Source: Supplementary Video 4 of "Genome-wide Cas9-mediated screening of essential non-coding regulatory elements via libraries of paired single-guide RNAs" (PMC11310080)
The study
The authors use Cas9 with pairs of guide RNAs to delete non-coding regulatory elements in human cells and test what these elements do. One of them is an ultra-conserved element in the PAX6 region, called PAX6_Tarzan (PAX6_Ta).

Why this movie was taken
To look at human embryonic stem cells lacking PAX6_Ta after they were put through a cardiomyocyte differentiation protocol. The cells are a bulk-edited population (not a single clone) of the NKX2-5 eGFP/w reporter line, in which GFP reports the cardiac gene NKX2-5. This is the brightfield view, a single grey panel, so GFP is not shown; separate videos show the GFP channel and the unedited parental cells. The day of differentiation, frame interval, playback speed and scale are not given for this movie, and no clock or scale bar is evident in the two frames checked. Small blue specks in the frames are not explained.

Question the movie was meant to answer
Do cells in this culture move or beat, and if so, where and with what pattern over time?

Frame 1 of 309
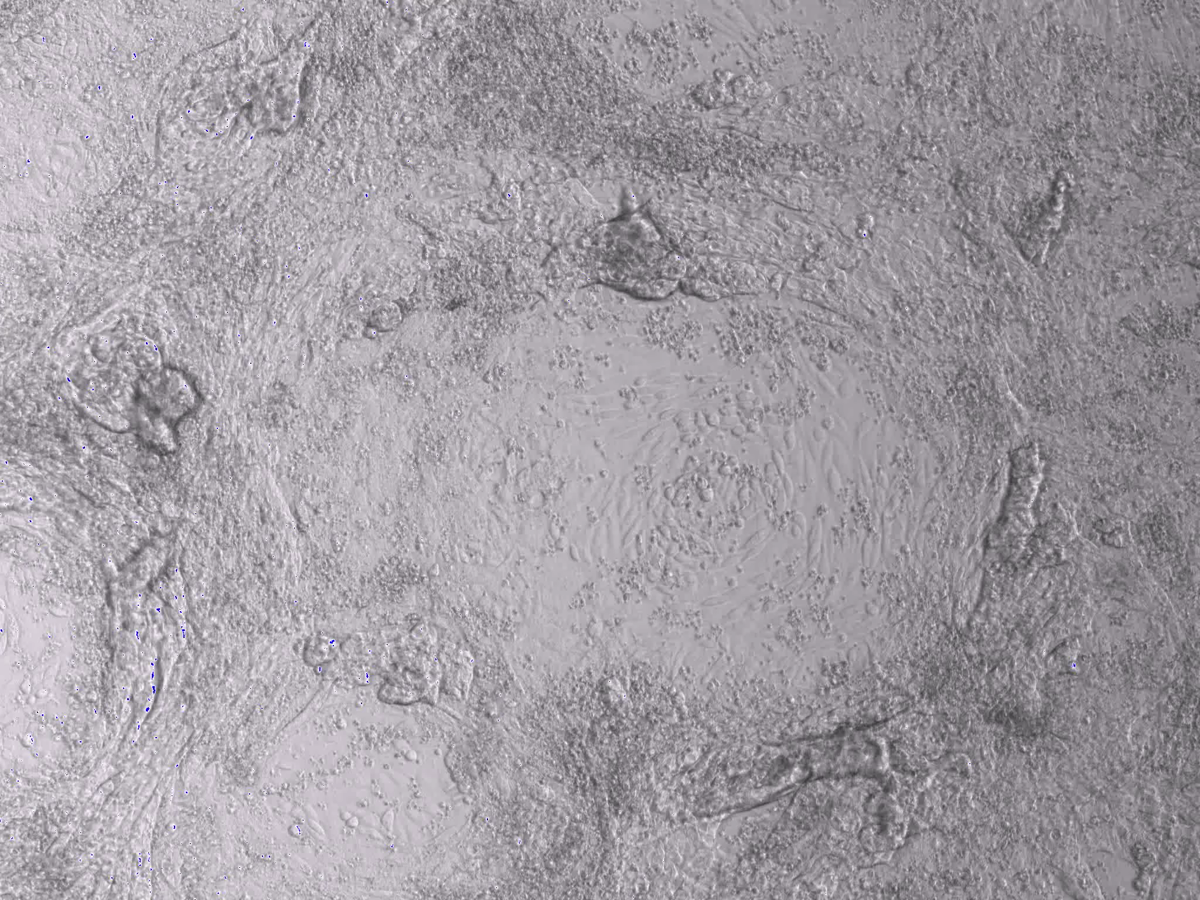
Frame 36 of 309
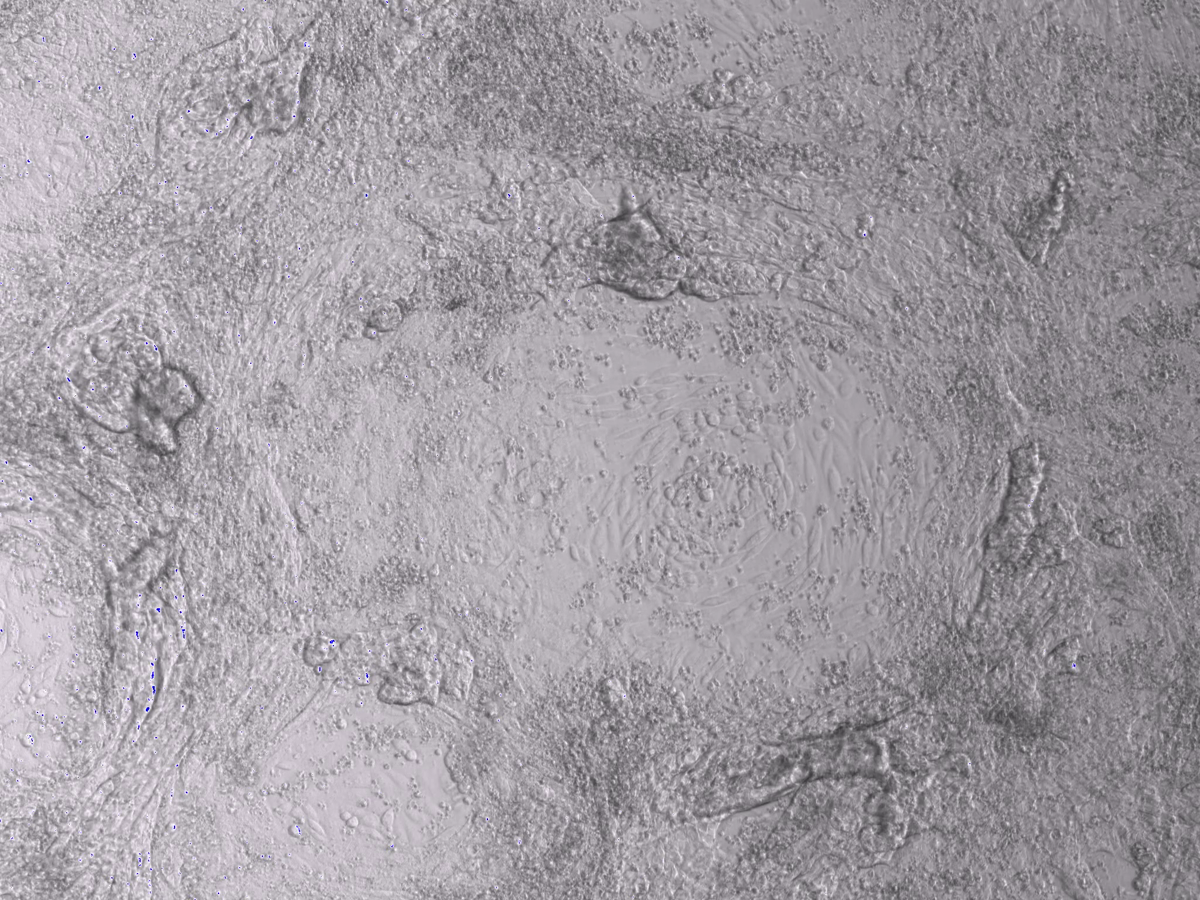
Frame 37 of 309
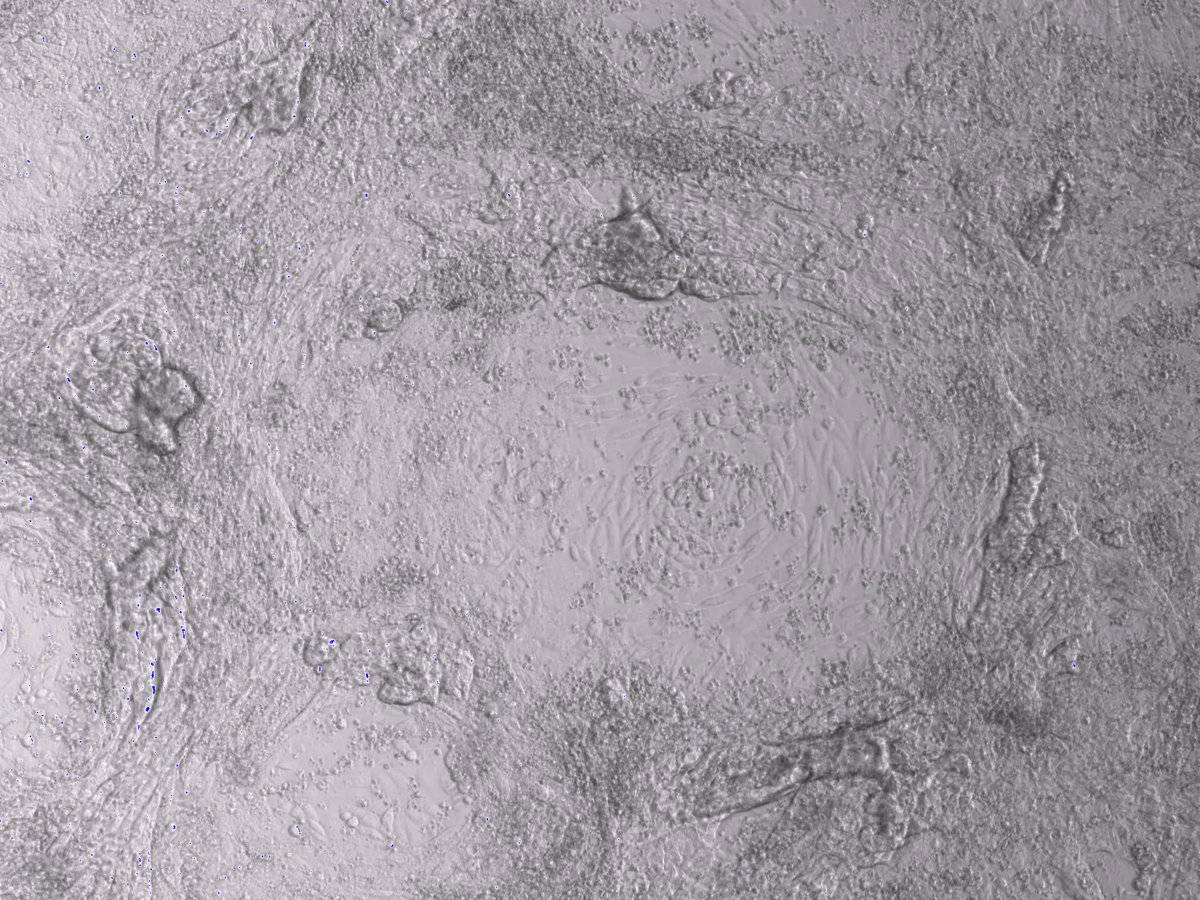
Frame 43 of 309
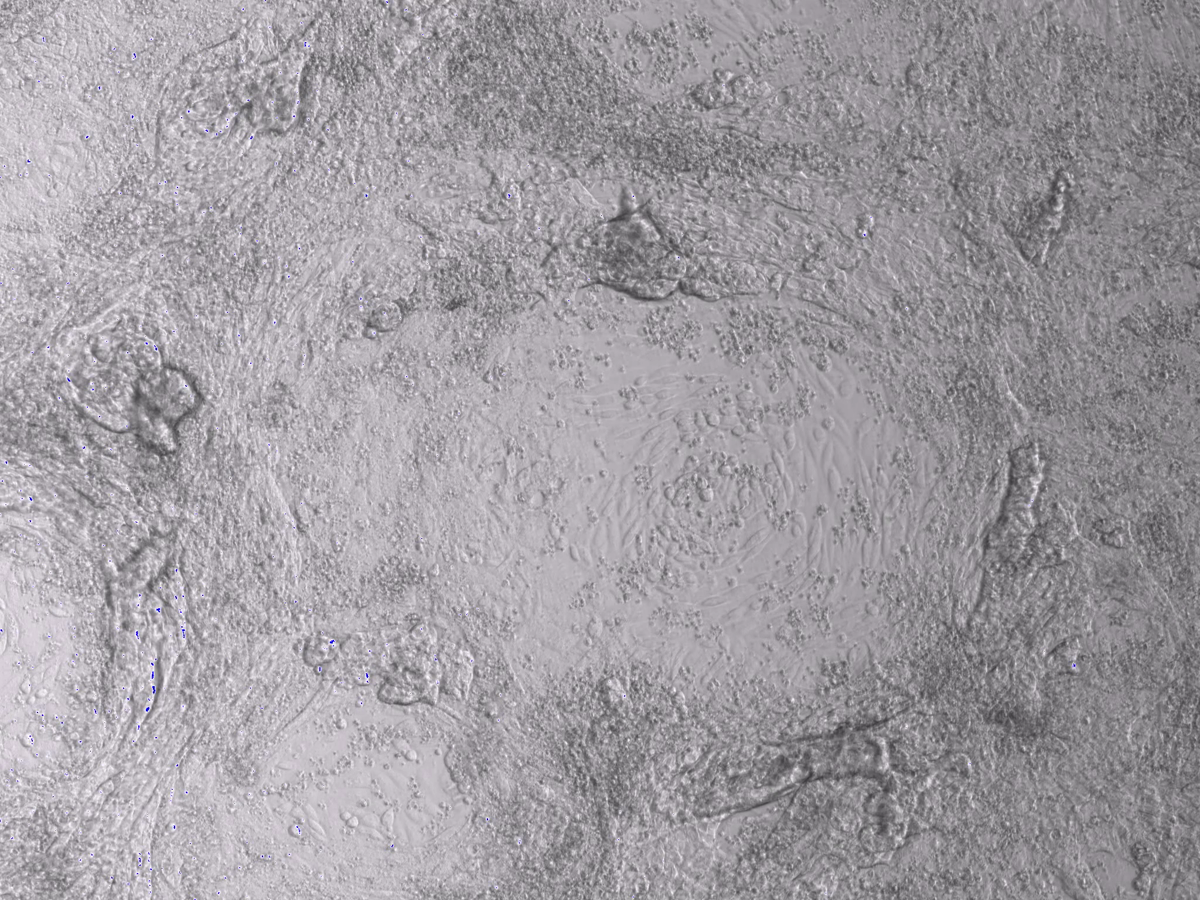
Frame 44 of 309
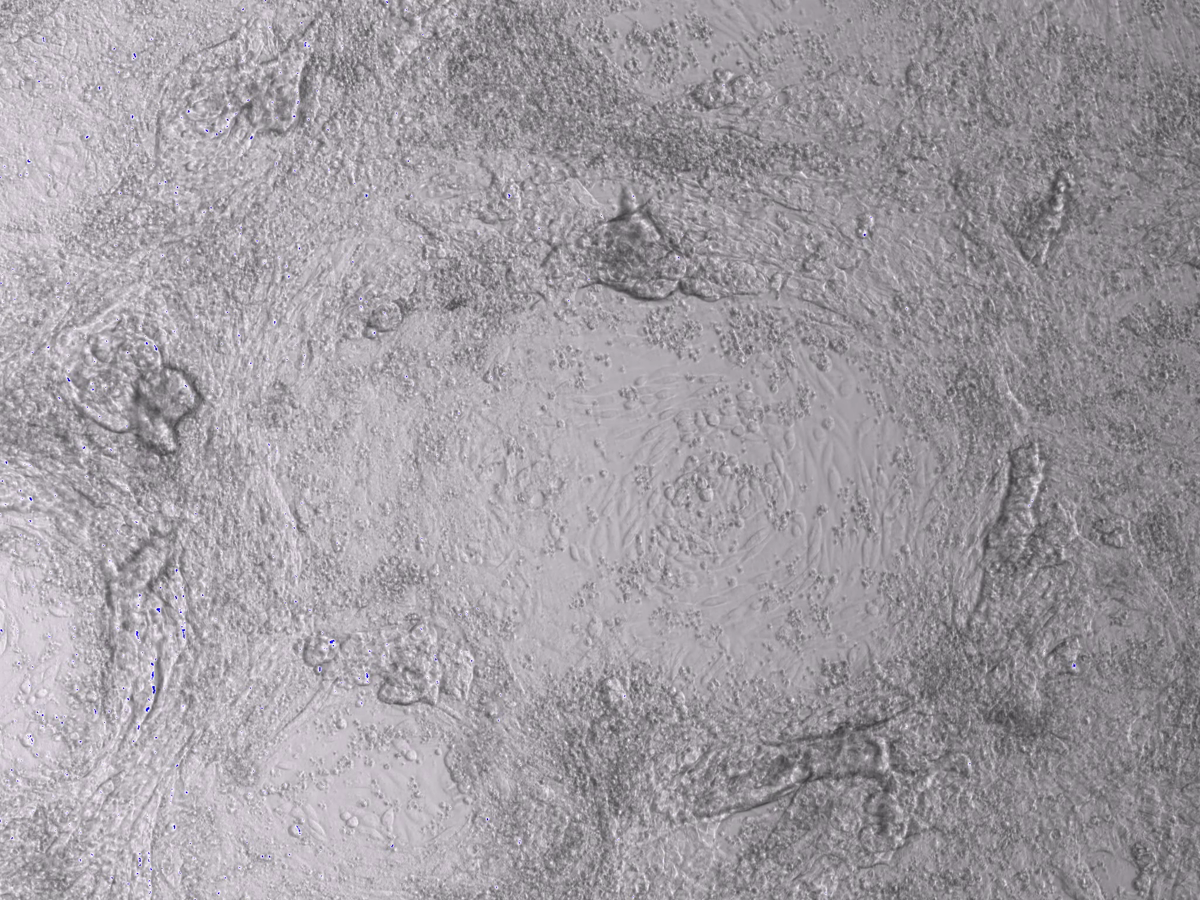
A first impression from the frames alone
Clumps with the NKX2-5 reporter on show no beat. Seen: none of the clumps, their strands or the attached spindle-shaped cells shorten and recoil; the sampled frames look superimposable, and the earlier notes report no beat in any frame. From the earlier notes' comparison with other videos of the paper: the clumps carry the NKX2-5 reporter, and the unedited parental sheet beats with a cycle of about 68 frames. Known: NKX2-5 marks entry into the cardiac programme, while beating also needs sarcomeres, calcium handling and pacemaking. Inference: the block in these cells lies after NKX2-5 onset, or the cells are quiescent or mechanically restrained. One field of a bulk-edited population cannot assign this to the deletion.

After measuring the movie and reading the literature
Edited heart-cell clumps stay still throughout the clip
In the one field filmed, all eight tracked clumps of gene-edited cells that had switched on a heart-cell marker stayed still, but another edited culture in the paper beats with a pause of about 45 seconds, so a short clip cannot show whether these clumps are unable to beat.

The tests that would give the cause (long recording, pacing, calcium imaging, matched control islands) cannot be run from these files. What can be settled is whether the clumps move.

Human embryonic stem cells lacking PAX6_Ta were taken through a heart-muscle protocol. I located eight reporter-positive clumps from the GFP movie of the same field and tracked them in brightfield. All eight, in the single field filmed, are still: 0.04-0.09 pixel peak to peak over 309 frames. The remaining changes are compression steps every twelve frames and slow drift of specks. The same code finds strong beating in unedited cells, tile SD 1.3-1.4 pixels, period 69 frames in brightfield and 45 in GFP. Artificial beats at four clump sites survived recompression. Regular beats of 0.25 pixel or more are excluded; at 0.1 pixel the case is weaker, since one clump drifts by that much. The GFP movie is a less sensitive test, with up to 1 pixel of apparent motion. Its 48-frame rhythm, uncomfortably close to the unedited period, starts at keyframes, also changes the background, and shifts clumps by at most 0.12 pixel.

The stillness is seen; the cause is not. Supplementary Fig. 9e shows another edited culture that beats mostly every 5.5-8 s, stops for about 45 s, then resumes, while unedited and AAVS1-edited controls beat throughout. That counts against a general loss of beating. Each edited movie covers about 4.5 unedited cycles, perhaps 18 s if a cycle lasts 4 s; the frame rate is not given. On that one trace, 27% of 18-s windows and 11% of 36-s windows hold no beat. A pause is thus possible, but stillness in both movies makes it less likely than it first seems. Persistently quiet, sparse islands fit at least as well. I put these at 40% and 48%, and a deletion-specific block at 6%. MYH6, MYH7 and RYR2 are not lower in edited bulk culture, though this does not test these clumps.

The reader's observation holds. Of its alternatives, quiescence is supported and the block after NKX2-5 onset is not; its caution about one bulk-edited field is right.

The paper says edited cells are fewer and beat irregularly, citing these videos, but these two files show no beat. Separation of reporter and beating is known from HAND1/HAND2 double knockouts, and non-beating stem-cell cardiomyocytes are common. All that is new is the measurement of this field: a reading note, not a discovery.

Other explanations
1. Deletion-specific block after NKX2-5 onset: 6%. For: KO only, reporter on, no motion. Against: 1 of 1 plotted KO field beats; MYH6, MYH7 and RYR2 are not significantly changed and not lower in bulk KO culture after differentiation, n = 3 with wide scatter. Bulk qPCR does not test these clumps. No matched islands.
2. Handling or mechanical restraint: 4%. WT beats, but whether conditions matched is not stated; not testable.
3. Motion below the limit or along the optical axis: 2%. WT motion is 1-12 px in the same software; injected 0.25 px beats survive compression.
4. A hidden beat in KO GFP every 48 frames, close to the WT 45-frame period: judged an artefact. Onsets fall at keyframes, texture in the cell-poor background changes with them, and clump shifts between event and non-event frames are at most 0.12 px. Against my reading: the spacing is close to the WT period and moment ratios differ by up to 1.1% in two clumps.

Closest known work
PMC11310080 (source, opened): same culture type; reports fewer GFP+ cells, irregular beating, and plots a long pause in KO; does not say these clumps are still.
PMC10845658 (passages opened): nearest independent paper. NKX2.5-eGFP hESC, HAND1/HAND2 double knockout: GFP+ fraction reaches WT level at day 10, beating starts only at days 10-12, and TBX5 rescues differentiation but not beating onset. Same: reporter and beating come apart. Differs: coding genes, a delay, not one still field.
PMC8699770 (passages opened): 17% of iCell cardiomyocytes, 34% of ventricular and 42% of atrial Pluricytes do not beat. Same: quiescence is common. Differs: single unedited cells.
PMC4710702 (passages opened): iPSC-cardiomyocyte clusters that are calcium-quiescent respond again to raised calcium. Same: quiet need not mean incapable. Differs: calcium readout, unedited.
Left as new: only the measurement that this particular field has no beat.

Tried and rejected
Periodic motion in KO brightfield clumps (none in 8 of 8); intensity beating, the paper's own readout (keyframe steps, and about 5% decline in GFP); 48-frame rhythm in KO GFP (compression artefact); moving spots in KO brightfield (slow drift and pixel flicker); compression hiding a brightfield beat (injection at 4 sites; not run for GFP). My first draft favoured a pause over persistent quiescence; the window counts in a check do not support that ranking, so it was changed.

